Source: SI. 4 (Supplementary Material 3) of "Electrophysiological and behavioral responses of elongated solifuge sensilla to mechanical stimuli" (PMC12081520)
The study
The authors ask whether the very long, hair-like sensilla on the 4th walking legs of solifuges (camel spiders) serve a mechanosensory function. They use electrophysiology and behavioral tests with low-frequency sound from a nearby speaker, and with air blown at the sensilla.

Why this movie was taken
It is a check of the air stimulus. An experimenter blew short "forceful breaths" (each under 1 s; about 23 cm away in the recordings) at a leg of a restrained animal, probably Eremobates pallipes. Bottom left: video of the leg. Bottom right: the same video with Python analysis (frame-by-frame subtraction and contour detection in a cropped area); the black square seems to be that area, and the red line the angle measured for the target sensillum. Top: angle difference in degrees (blue) and its running average (red) against time in seconds; negative values point up and the axis can rescale. The plot spans about 10.3 s. No fluorescent markers; no scale bar.

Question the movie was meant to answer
What does the target sensillum do, if anything, during the breath stimuli?

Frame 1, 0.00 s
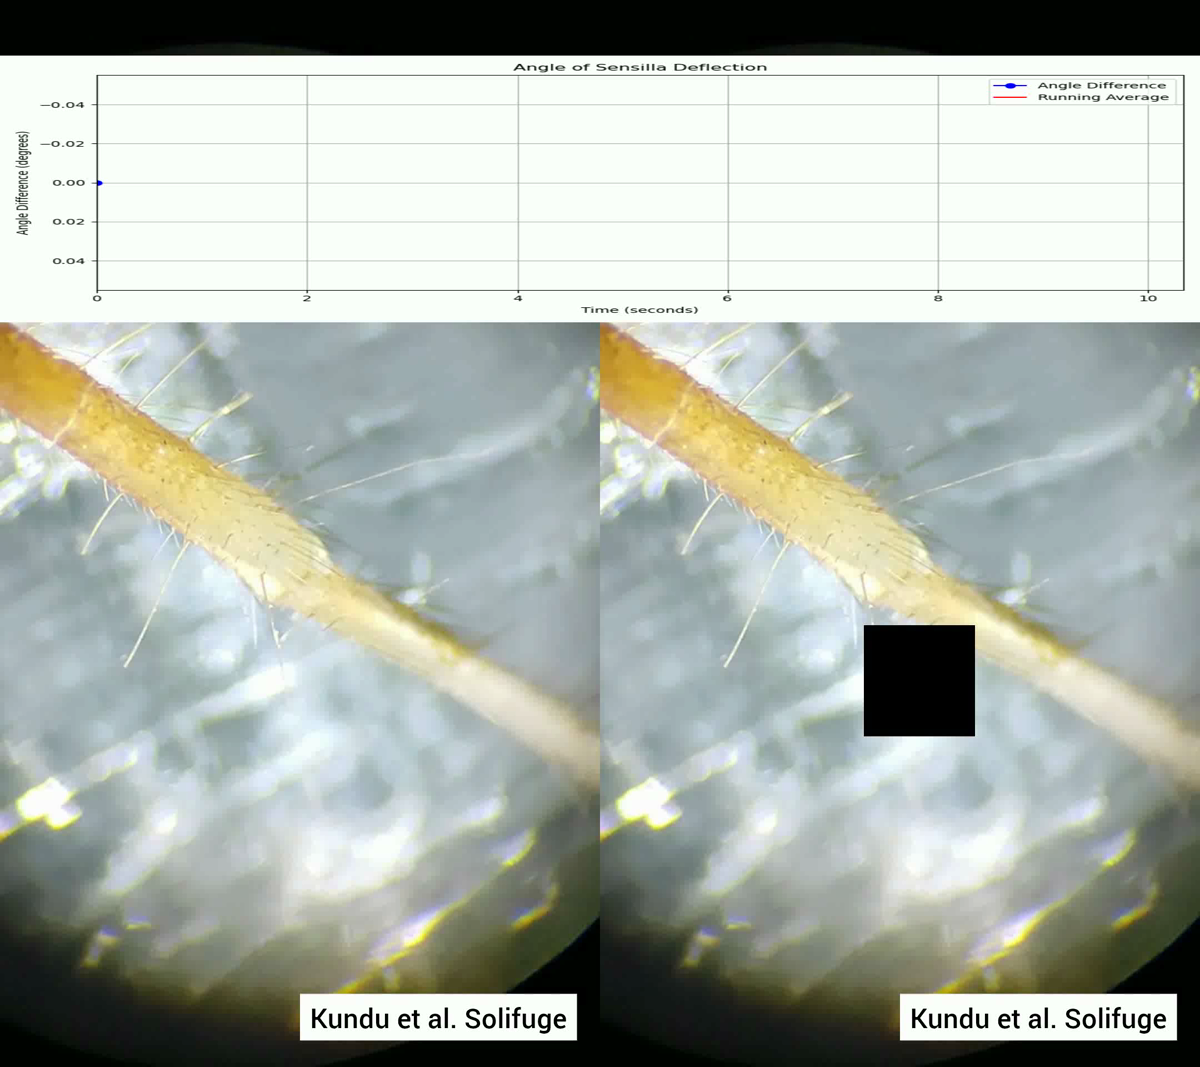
The leg is at rest before any visible breath response, with its sensilla standing out from the cuticle into the air. Two leg segments meet at a joint. A dense coat of short setae covers the thicker segment, and much longer hair-like sensilla project from both sides, including one very fine shaft reaching far from the leg near the joint. The target is probably a slender sensillum hanging beneath the joint, since its distal end falls within the analysis area.

In arachnid mechanosensory hairs generally, the shaft is a dead cuticular lever held in a flexible socket. It has no muscle of its own, so it moves when air drag or contact pushes it, or when the leg carries it. Tilting the shaft deforms sensory dendrites at its base, opening mechanically gated channels and driving spikes. Solifuges are generally held to lack trichobothria, the delicate air-flow hairs of spiders and scorpions, so whether these long sensilla could detect air movement is an open question.

The breaths will test the first step, whether moving air deflects the shaft; the video cannot show neural firing. The single plotted point at 0° is the reference posture, and the blank analysis area reports no change yet. One frame cannot establish stillness.

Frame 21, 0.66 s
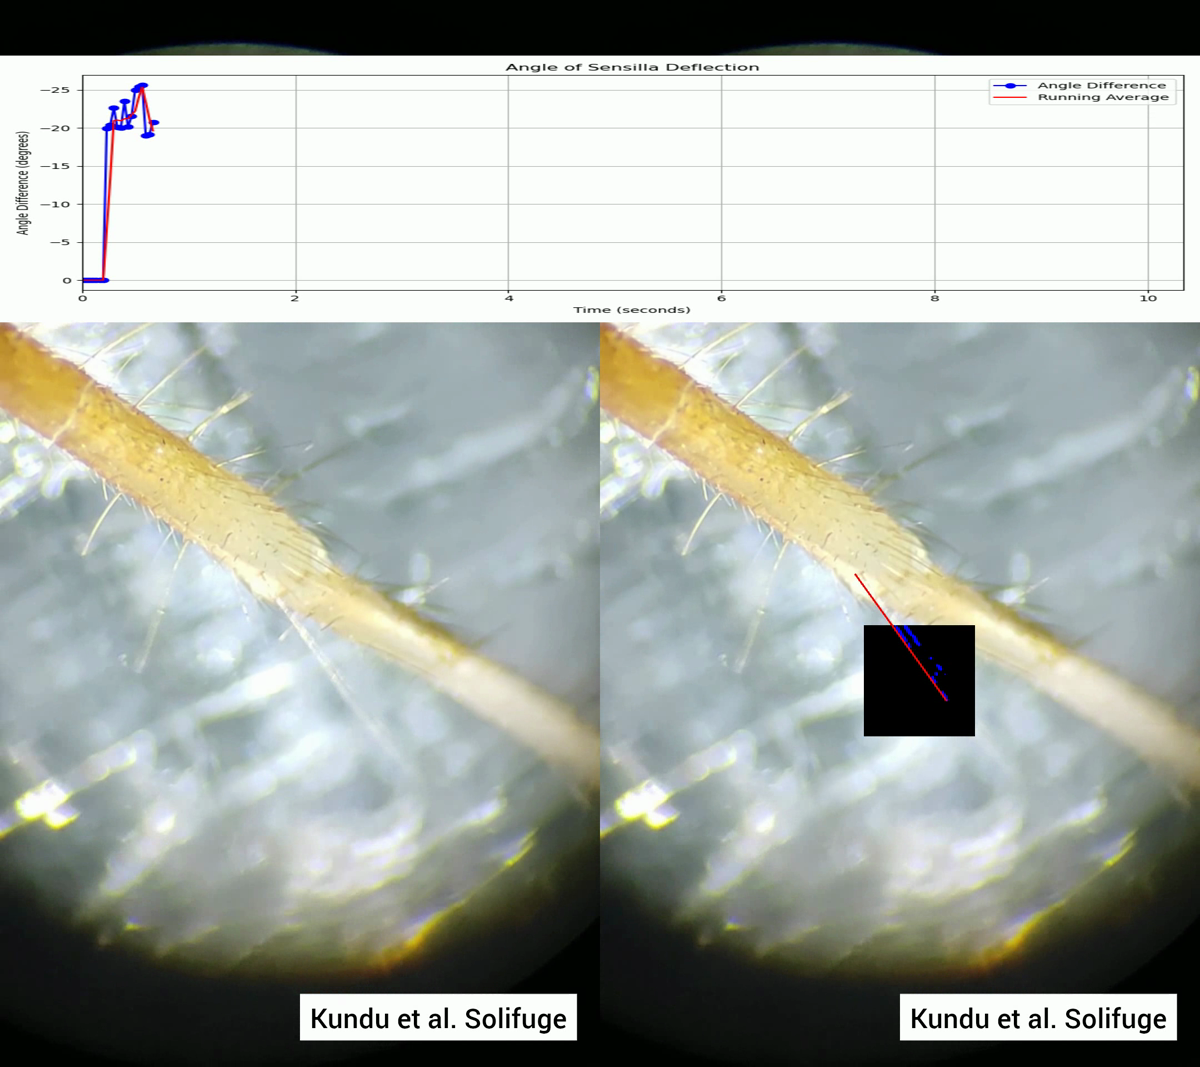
The first breath has probably arrived: a long, slender sensillum now slants from beneath the joint toward the leg tip and stays there while the leg holds its position. The trace leaves 0° at about 0.2 s, reaches −20° within roughly one video frame and then varies between −19° and −25.5°. Because the leg hardly moves, air drag on a compliant hinged shaft explains this better than leg movement. A thicker sensillum further up the leg leans the same way by only about 7°, building up over some 0.3 s, and most of the short setae barely shift, suggesting a stiffer mounting or less drag.

The sustained tilt suggests continuing airflow. Its few-degree wobble could be flutter or tracking error, since the detected contours are sparse.

The slanting shaft is the hair that hung beneath the joint: the hanging hair smears and leaves its place as the slanting shaft appears at the same base. Its full length was hard to see at rest against the bright background. The fine shaft on the opposite side of the leg vanishes in the frame where the target starts to move. It is probably a second compliant hair, moved or blurred by the same air.

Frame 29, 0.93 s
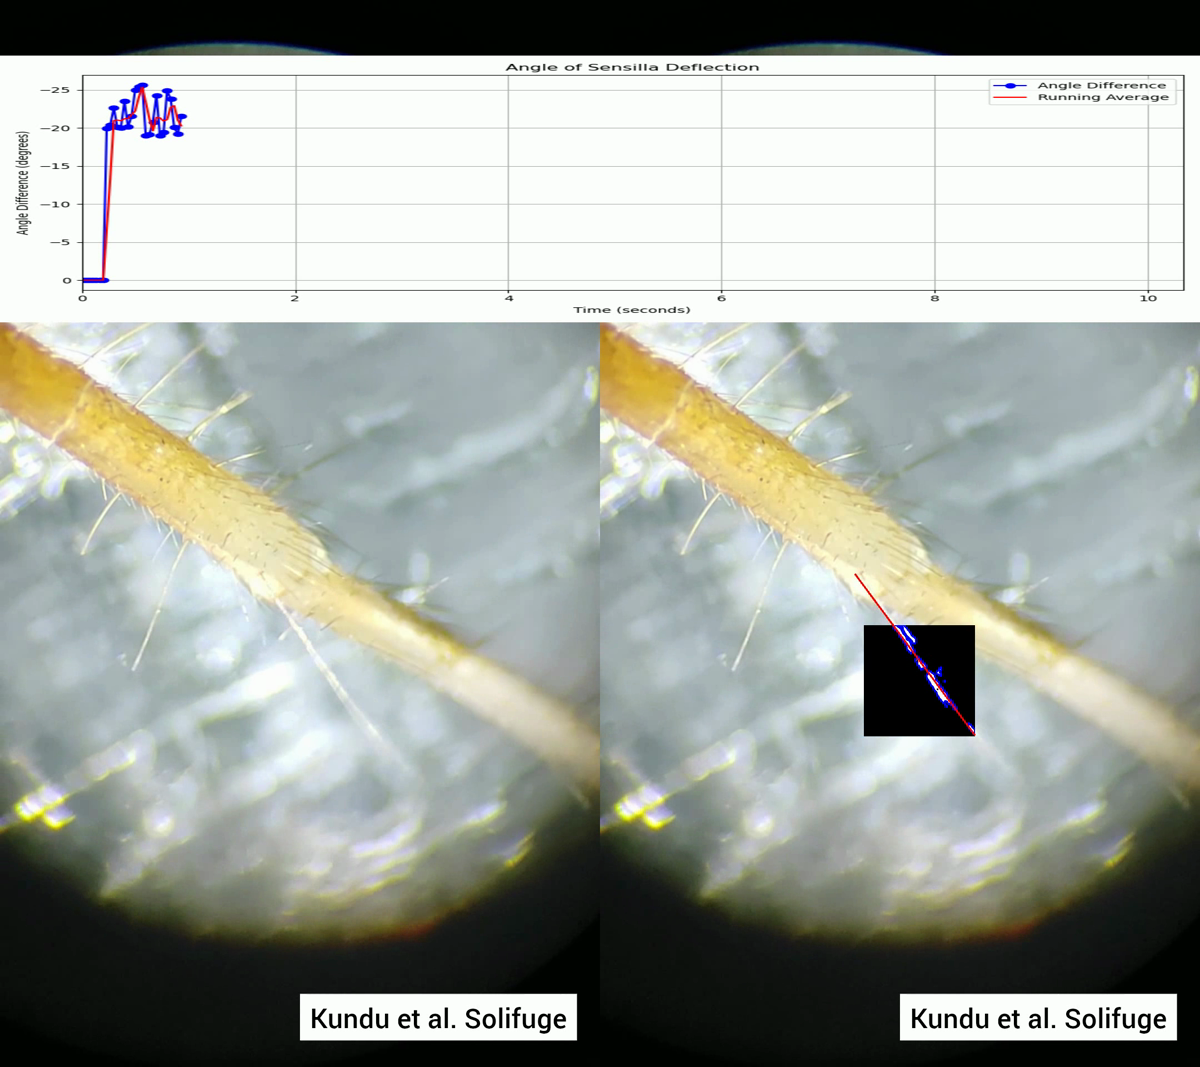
The target sensillum stays swung toward the leg tip, neither recoiling nor bending much further, while the leg holds still. This fits drag from a continuing breath balancing the restoring torque of its flexible socket. Its shaft fades and sharpens from frame to frame, so it probably vibrates or moves through the focal plane, and it ends more distinct than before.

The trace keeps moving between about −19° and −25°. Part of this is real, because the shaft's own slant also shifts over about 5° from frame to frame, as flutter or unsteady flow would produce. Individual highs are less certain, since two of them (near −24° and −25°) come when the analysis area contains almost no detected contour; the tilt of 20° or slightly more is the safer reading.

The thicker sensillum further up the leg, blurred earlier, is now sharp and has eased slightly back from the leg tip, perhaps because the airflow there is weakening. If the target stays tilted after the breath ends, its hinge recovers slowly or 0° was not its true resting angle.

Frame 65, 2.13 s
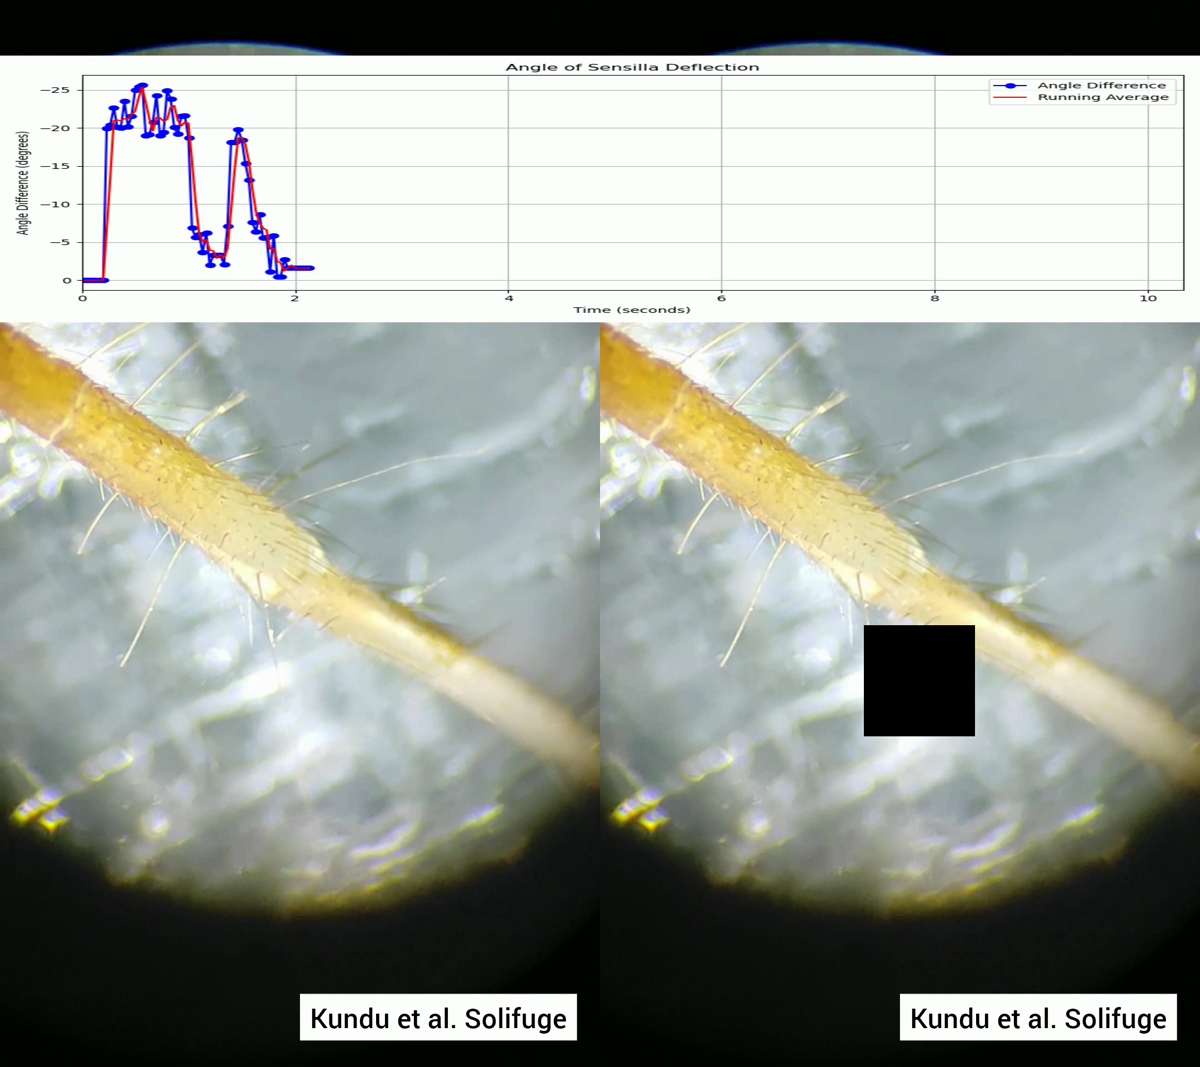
The target sensillum springs back when the first airflow stops, then is deflected again, so its socket returns the shaft elastically. The trace drops about 12° within roughly one video frame near 1.0 s, then settles toward −2°. It jumps to nearly −20° around 1.4 to 1.5 s, probably with a second breath or gust, and declines over about 0.4 s. Because the first return was so quick, that slower decline probably reflects fading airflow rather than a sluggish hinge. This argues against the slow recovery I considered earlier.

The fine shaft above the joint is a second air-sensitive hair, not the target swung across the leg. As the second airflow fades, near 1.6 s, it reappears with its outer part bent toward the leg tip while the target is still visible at a steep slant beneath the joint, and it then straightens to its rest position. The thicker sensillum upstream has swung back only several degrees, consistent with a stiffer mounting.

The small angles come from scraps of contour at the edge of the analysis area, where the target's hanging base lies, so they follow only its proximal part. The final flat −1.6° coincides with an empty area. Frame subtraction cannot register a motionless hair, so it is probably a held value; the hair itself hangs near its starting posture.

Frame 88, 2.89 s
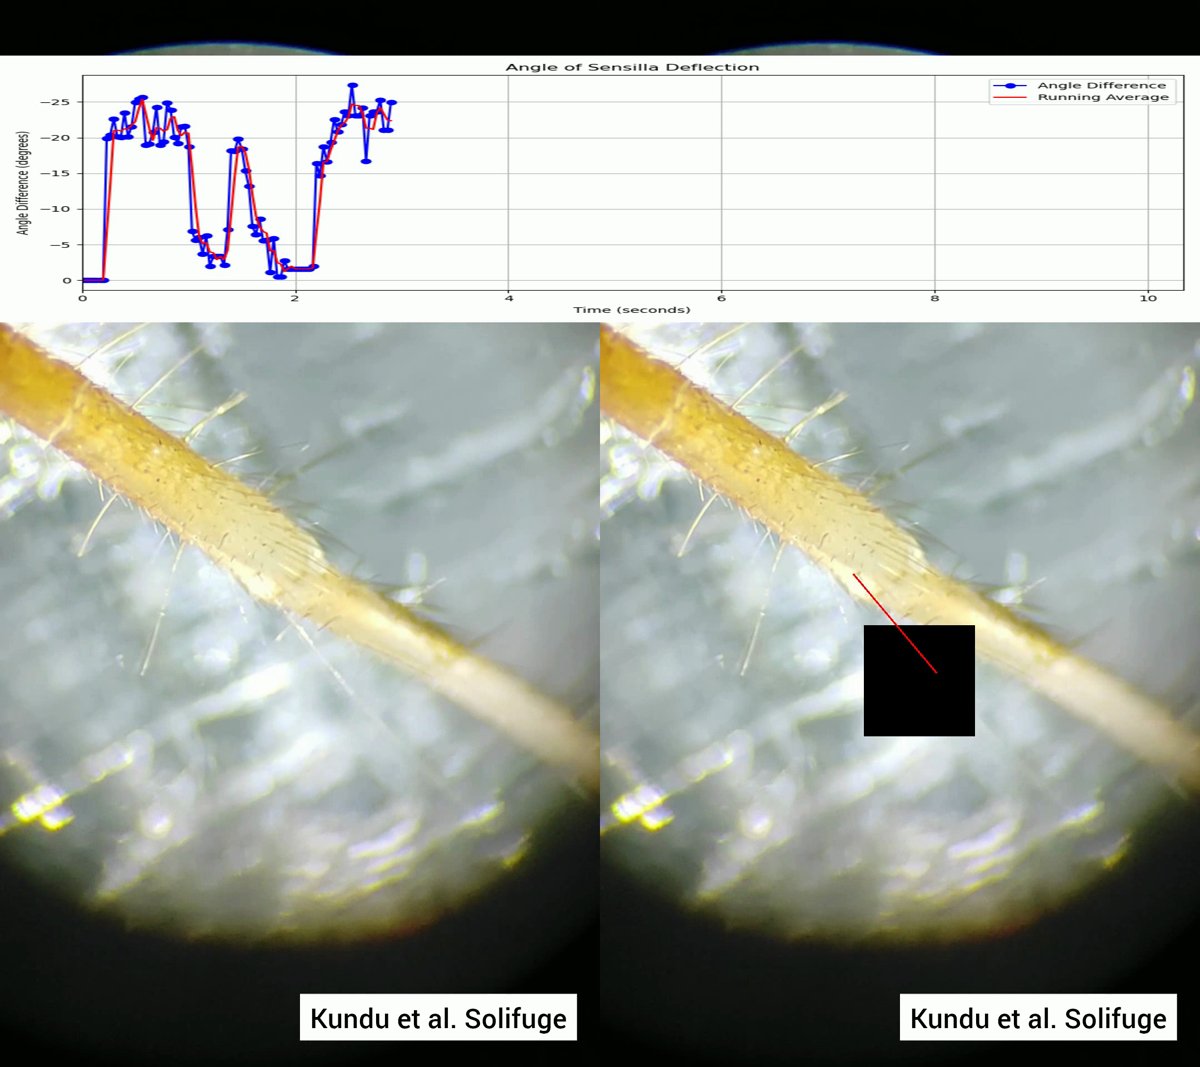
A third airflow deflects the target sensillum almost as fast as the first, so its socket still yields readily after two earlier deflections. The trace jumps from about −2° to −16° within roughly one video frame near 2.2 s, climbs more slowly past −20° over the next 0.2 s, then holds mostly between −21° and −25°. The slow climb probably follows strengthening airflow, since the shaft itself slants further over the same period. The brief extremes near −27° and −17° are doubtful because the analysis area is nearly empty of contour and the shaft shows no matching jumps.

The leg stays in place, again favouring drag over leg movement. The thicker sensillum upstream also leans toward the leg tip, by roughly 10° and building over about 0.2 s, so airflow reaches it too but moves it less. This is more than its lean of about 7° in the first airflow, so the air there is probably stronger this time.

The fine shaft above the joint vanishes again in the frame where the target swings. It is a second hair, and it probably bends or vibrates too fast to be seen sharply. Hairs on both sides of the leg therefore seem to respond to the same air.

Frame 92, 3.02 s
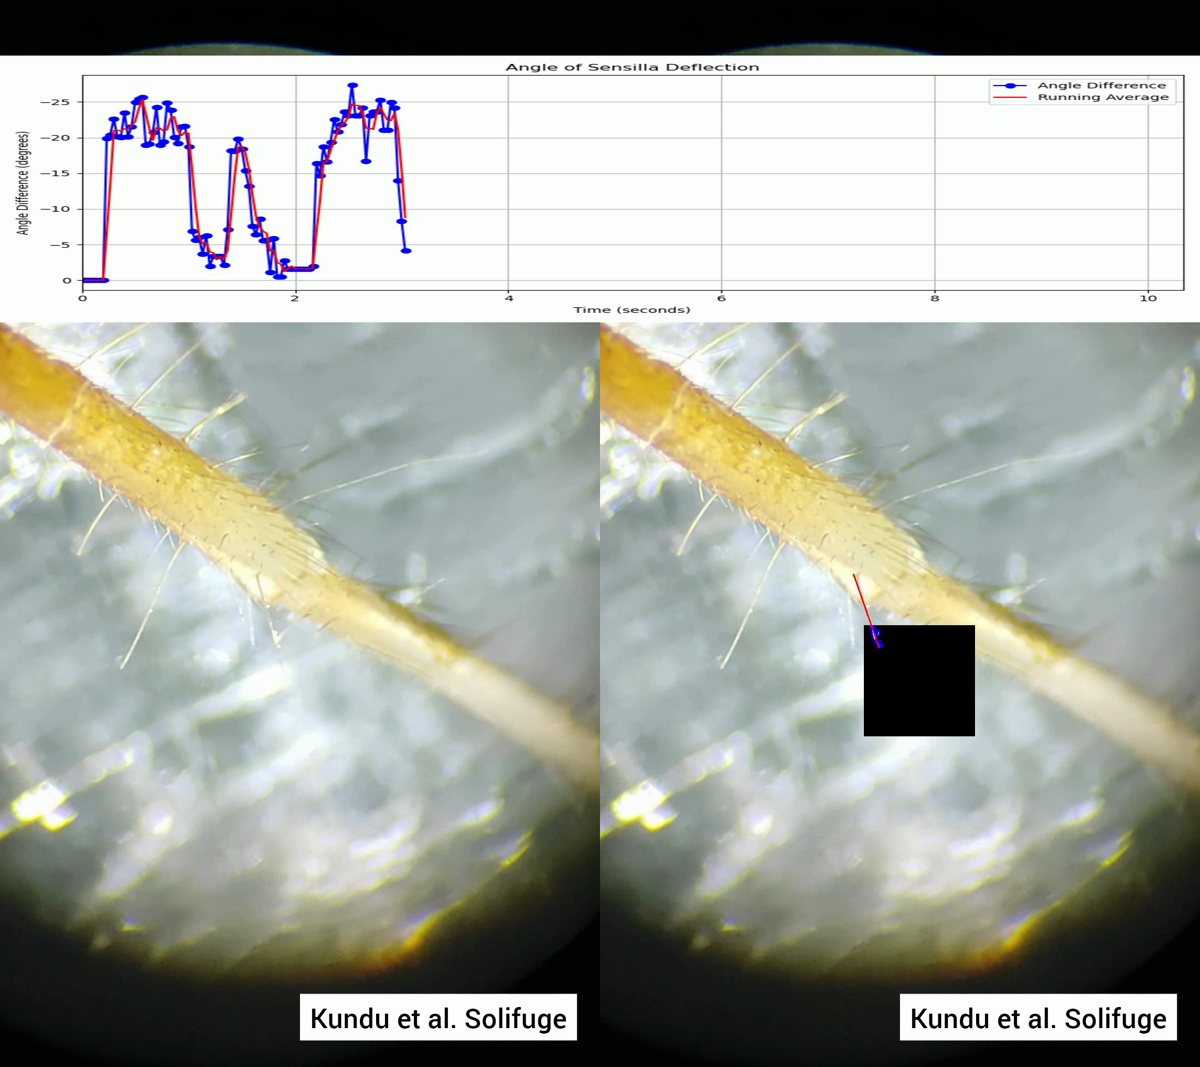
The target sensillum recoils as the third airflow ends, probably pulled back by elastic energy stored in its bent socket once drag falls. The long shaft first swings partway back, away from the leg tip, and one video frame later lies within several degrees of its hanging rest position, where it is hard to see against the background. The leg stays put, so this is passive recoil of the hair. The thicker sensillum upstream swings back too, by nearly 10°, consistent with a shared loss of airflow; it is almost at rest when the target is only partway back.

The fine shaft above the joint reappears as the target's recoil nears its end, so this second hair also straightens when the air drops.

The real recoil is probably slightly ahead of the plotted fall from about −24° to −4°. Frame subtraction also marks where the shaft has just been: the −14° point matches its position one frame earlier. The final −8° and −4° come from scraps at the edge of the analysis area, over the target's own base, so they describe the last part of its return only roughly.

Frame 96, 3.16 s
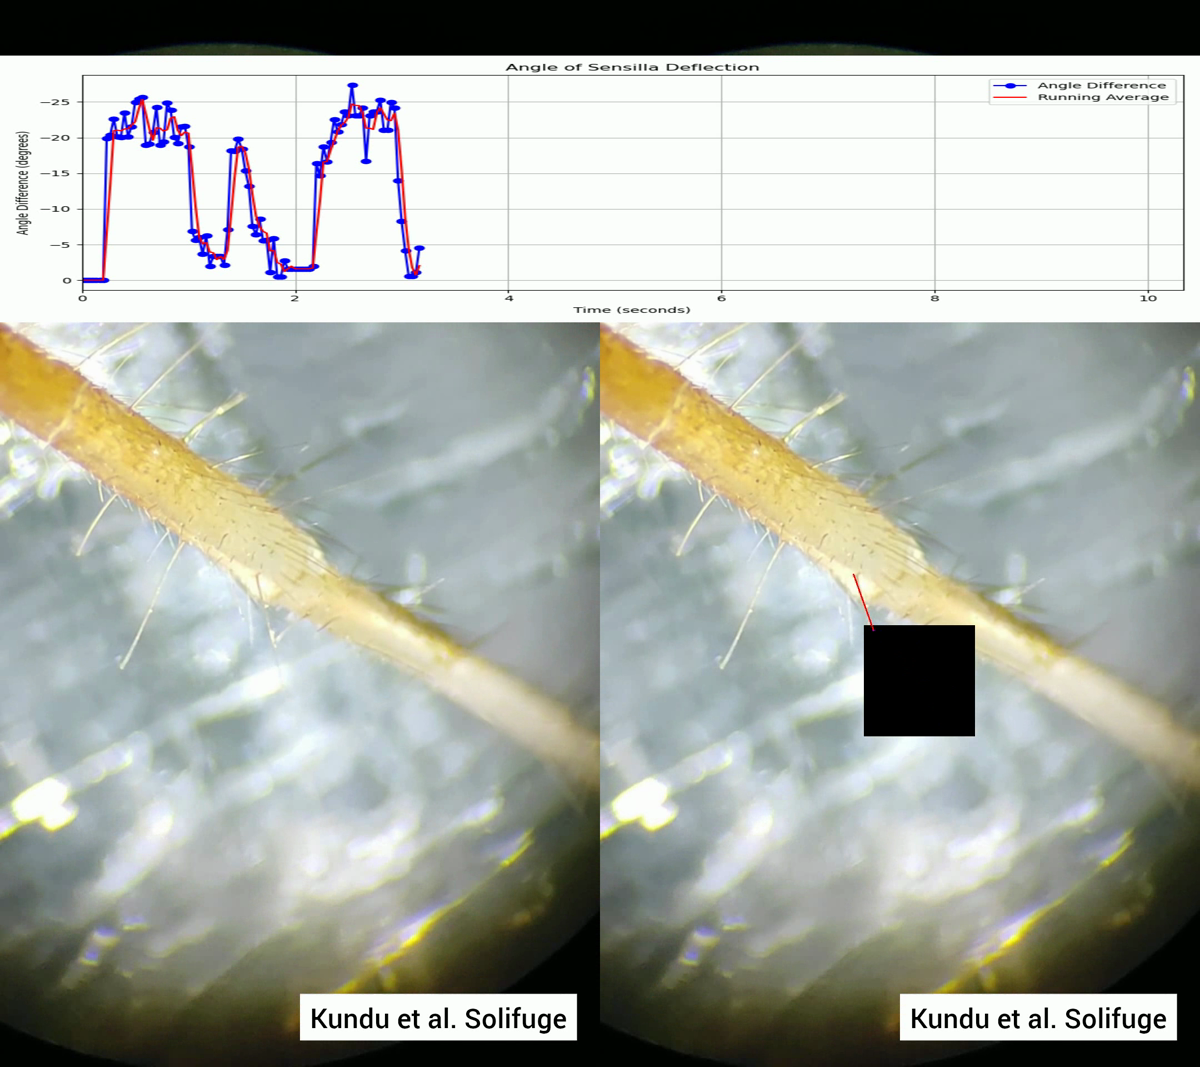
The target sensillum has completed nearly all of its elastic recoil, and a new airflow is probably just beginning. The long slanting shaft stays absent beneath the joint, the leg holds still, and the thicker sensillum upstream keeps close to the angle it returned to, so drag on these hairs had largely fallen away. The trace reaches about −0.5° within one or two video frames, which fits a quick, well-damped return with no obvious ringing.

The small rise to about −4.5° at the end rests on a fitted line that catches only the edge of the almost empty analysis area, over the target's hanging base. That alone would be weak evidence. However, the fine shaft above the joint also fades in this same frame, as it did when each earlier deflection began. Two hairs changing together point to moving air rather than to a tracking error, although the target's own tilt is still too small to see.

